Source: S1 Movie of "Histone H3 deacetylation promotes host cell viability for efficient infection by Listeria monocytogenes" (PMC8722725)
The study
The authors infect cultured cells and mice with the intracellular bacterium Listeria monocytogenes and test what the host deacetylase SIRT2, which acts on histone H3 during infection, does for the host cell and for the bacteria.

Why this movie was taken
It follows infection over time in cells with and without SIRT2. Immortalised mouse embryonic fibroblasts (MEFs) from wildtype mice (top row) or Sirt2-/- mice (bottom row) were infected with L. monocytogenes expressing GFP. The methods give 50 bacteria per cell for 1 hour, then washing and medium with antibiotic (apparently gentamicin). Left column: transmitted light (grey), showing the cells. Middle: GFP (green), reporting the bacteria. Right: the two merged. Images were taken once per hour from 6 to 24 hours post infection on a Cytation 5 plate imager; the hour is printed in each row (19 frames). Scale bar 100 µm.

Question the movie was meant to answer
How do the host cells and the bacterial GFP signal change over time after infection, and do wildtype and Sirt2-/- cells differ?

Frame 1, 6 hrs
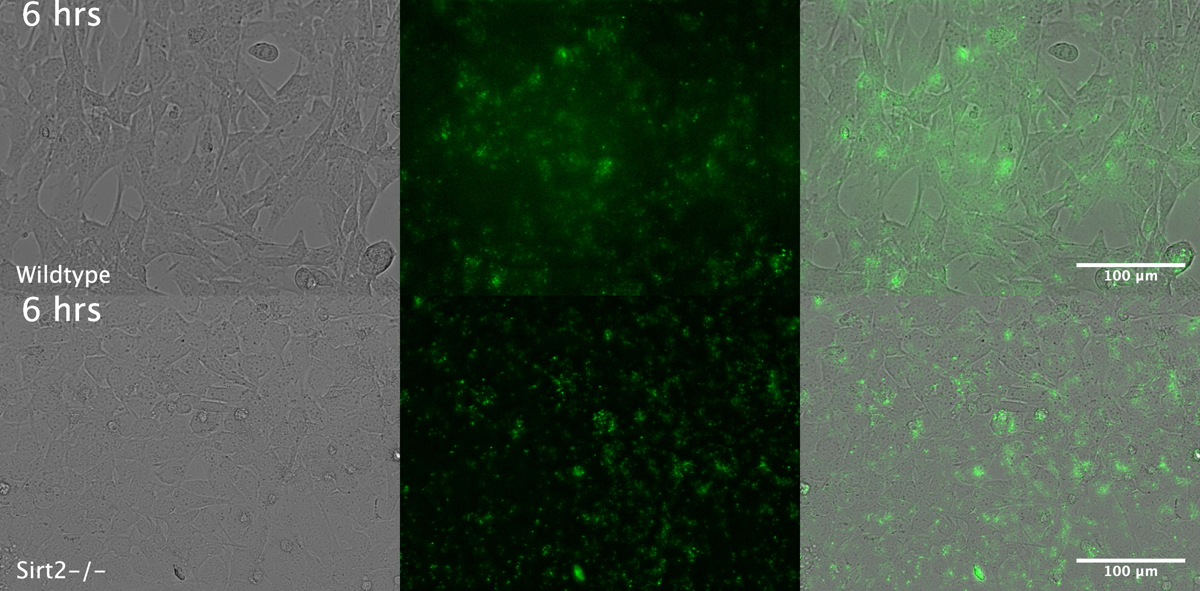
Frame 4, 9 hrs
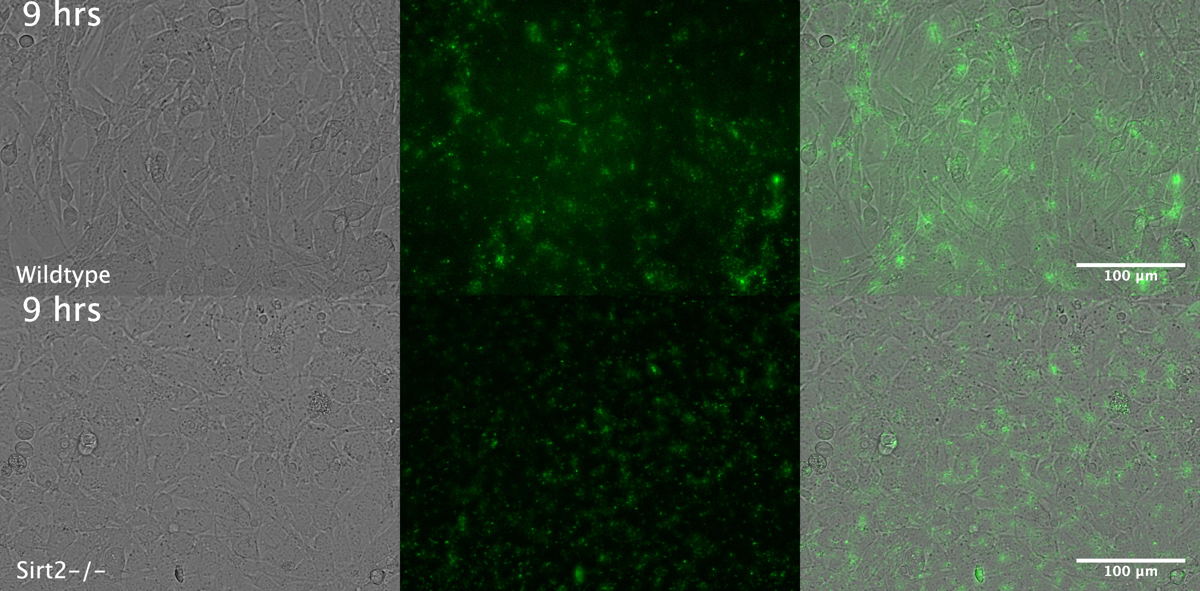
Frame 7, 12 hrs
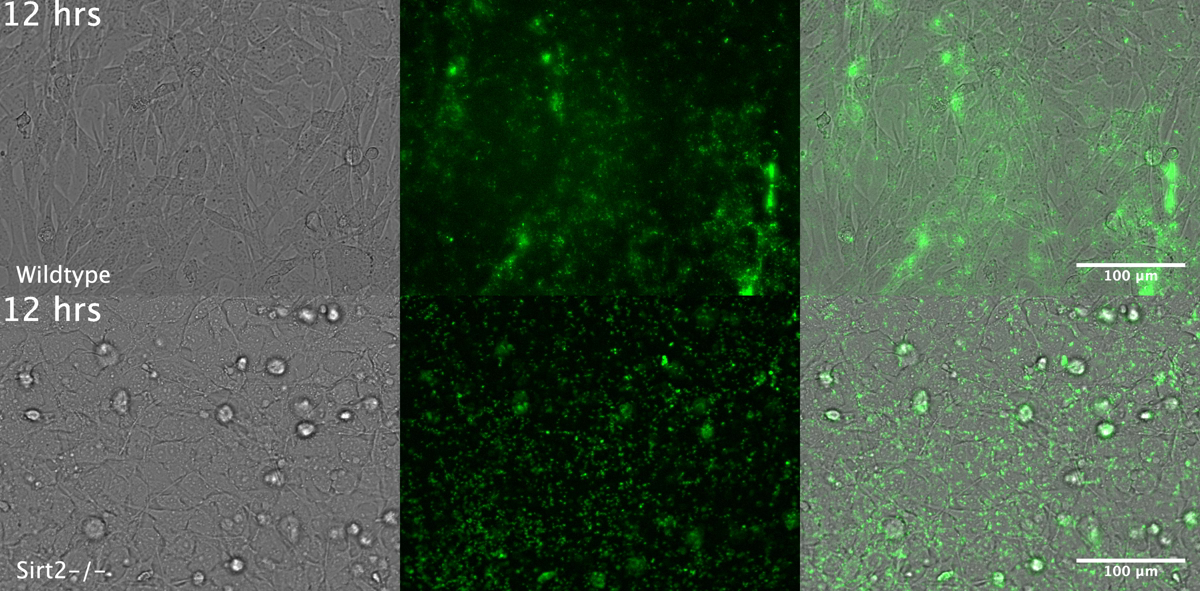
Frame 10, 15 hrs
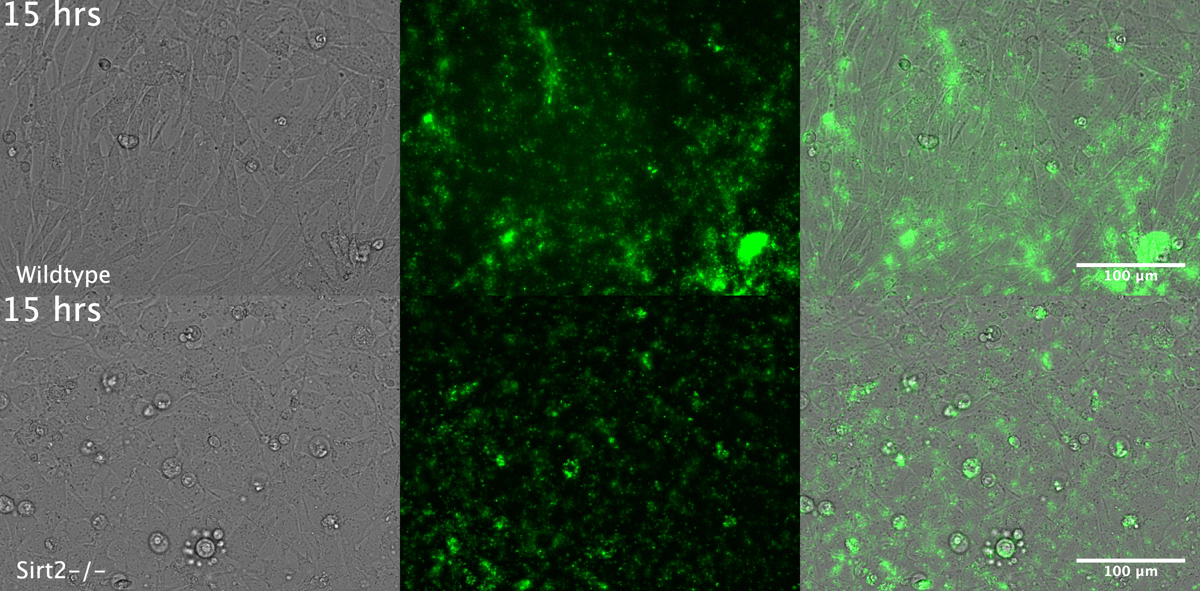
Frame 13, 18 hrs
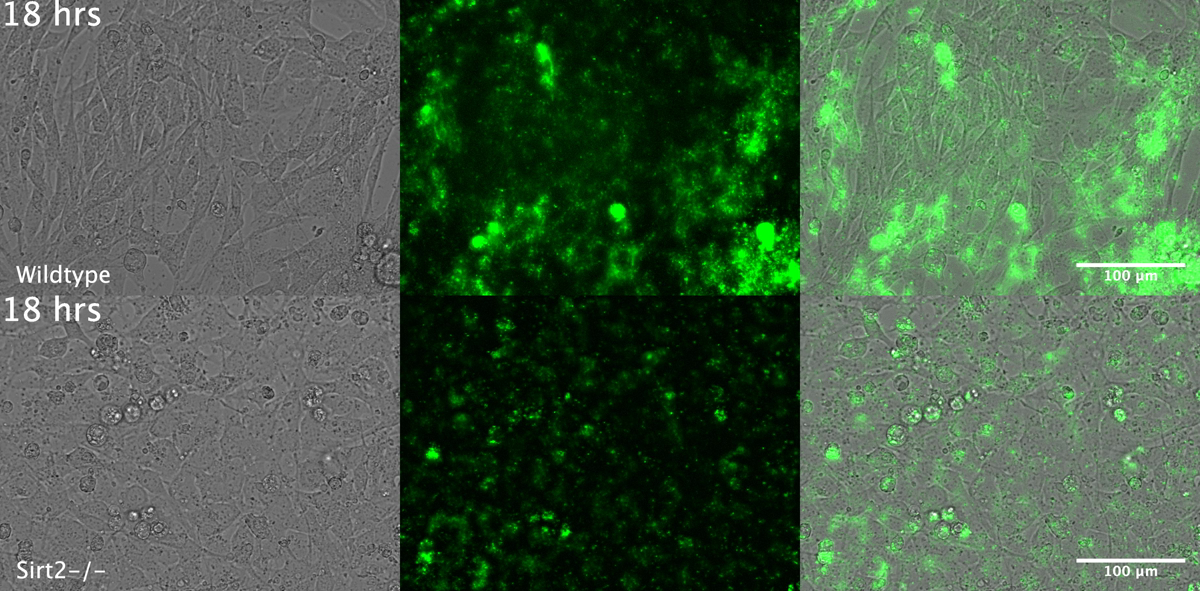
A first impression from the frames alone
Sirt2-/- cells start well seeded and stay evenly speckled, pointing to a block after association or entry. Seen: Sirt2-/- cells have many discrete puncta and clusters at 6 hours, and dense puncta across the field when focus sharpens at 12 hours, yet no wildtype-sized focus by 24. Inference: too few starting bacteria is unlikely to explain the difference; failure of vacuole escape, replication, spread or host retention fits better. GFP cannot separate internal from surface-bound bacteria, or live from recently killed ones.

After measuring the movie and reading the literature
Cells lacking SIRT2 start equally infected, then lag
In one filmed field per genotype, mouse cells without SIRT2 begin with about as many visible bacteria as normal cells but never build large bacterial patches; the source paper already reports the equal start and later shortfall, and blames host cell death.

What the movie cannot show comes first: it has one field per genotype, no stain for internal bacteria, vacuoles, spread or death, and hourly frames in which single cells cannot be followed. Cause is therefore inferred.

The reader saw Sirt2-/- fibroblasts start well supplied with bacteria yet build no large foci, and inferred a block after association or entry. The start is real. At 8 h, in comparable focus, there are 203 puncta in wildtype and 181 in Sirt2-/-; at 6 h, with sharpness matched, 119 and 137, and equal bright area once haze is removed (1038 um2 each). The dense 12 h speckling is one frame at another focal plane. In 19 of 19 frames Sirt2-/- has no focus near the final wildtype size; at 24 h the largest patch is about 900 um2 against 23,000, and the gap survives background subtraction. "Evenly speckled" fails late: patchiness doubles from 10 to 24 h. Most of the gap comes from wildtype foci near the field edges; in the interior, signal rises 2.0-fold and 1.7-fold. A second Sirt2-/- field, in S1D, has a focus-like cluster at 12 h.

The paper already answers the seeding question. Colony counts do not differ at 2.5 or 6 h and are lower only at 24 h (S1C); GFP curves overlap to about 13 h (Fig 1D). HeLa cells with SIRT2 inhibited or silenced end with fewer bacteria from a similar start. The authors propose that heavily infected Sirt2-/- cells die. "After entry" is thus right, and vacuole escape or early replication is unlikely.

Host death remains the best explanation, at about 60%. For it: rounded cells appear around 11-12 h, GFP gathers on them, viability falls to about 70%, and DNA damage is raised by 6 h (S2C). Against it: bright area already rises in wildtype and falls in Sirt2-/- from 6 to 10 h, before rounding; bacteria per cell also fall in inhibitor-treated HeLa (S8); a 30% viability loss is smaller than the colony deficit; this field does not lose GFP after 20 h; and GFP enrichment on high-contrast areas occurs in wildtype too.

What is left is a lead: reduced spread or focus growth before death. It rests on one field each, and the replicated GFP curve shows no early gap. Focus size before 12 h in many fields, or with death inhibited, would settle it. The reported finding itself restates the source paper.

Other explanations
1. Too few bacteria enter: about 3%. Against: equal 2.5 h CFU (S1C MEF; S1B AGK2 HeLa; S7D siRNA HeLa, largely) and similar movie seeding.
2. Block of vacuole escape or early replication: about 5%. Against: CFU not different at 6 h and several-fold up from 2.5 h (S1C); AGK2 HeLa about 6-fold vs 7-fold (Fig 5B). For: nothing direct. No vacuole stain seen.
3. Reduced cell-to-cell spread or late growth before or apart from death: about 22%. For: focus area diverges by 10 h, before visible rounding; CFU per cell lower (S8); impaired spread lowers bacteria per focus elsewhere (PMC11838505). Against: Fig 1D shows no early gap in four experiments; S1D KO field has a cluster at 12 h.
4. Field choice and focus make the focus contrast: about 8%. For: one field each; interior growth 2.0x vs 1.7x. Against: Fig 1D and S1C show the late deficit in replicates.
5. Puncta are mostly surface-bound or dead: about 2%. Against: CFU after gentamicin.

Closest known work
Nearest: PMC8722725 (source, opened): same cells and movie, same equal start and late deficit, explained by host death. Left over: focus size over time, in one field.
PMC11838505 (passages opened): Listeria foci; less spread means fewer bacteria per focus; no SIRT2.
PMC5874734 (passages opened): review, host death removes the Listeria niche.
PMC11782612 (passages opened): executioner caspases limit Listeria in HeLa without overt death at low MOI; no SIRT2.
PMC5581327 (passages opened): SIRT2-/- macrophages engulf more bacteria; other bacteria and cells.
PMC7398663 (not opened; abstract): SIRT2 inhibition restricts M. tuberculosis.
PMC6363384 (not opened; abstract): heterogeneous Listeria foci.

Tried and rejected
Raw puncta as proof of more bacteria in KO at 6 h: rejected, mostly focus and haze. The 12 h burst as growth: rejected, focal plane. Punctum persistence as a sign of static or dead bacteria: uninformative, both genotypes lose correlation within 1-4 h; peaks between mismatched rows were 0.09-0.13 while adjacent late WT frames reached 0.63. KO transmitted registration fails at several steps between 11 and 17 h. GFP on high-contrast areas as a death marker: weakened, present in WT and at 6 h. Death as sole cause: weakened by early divergence of bright area.

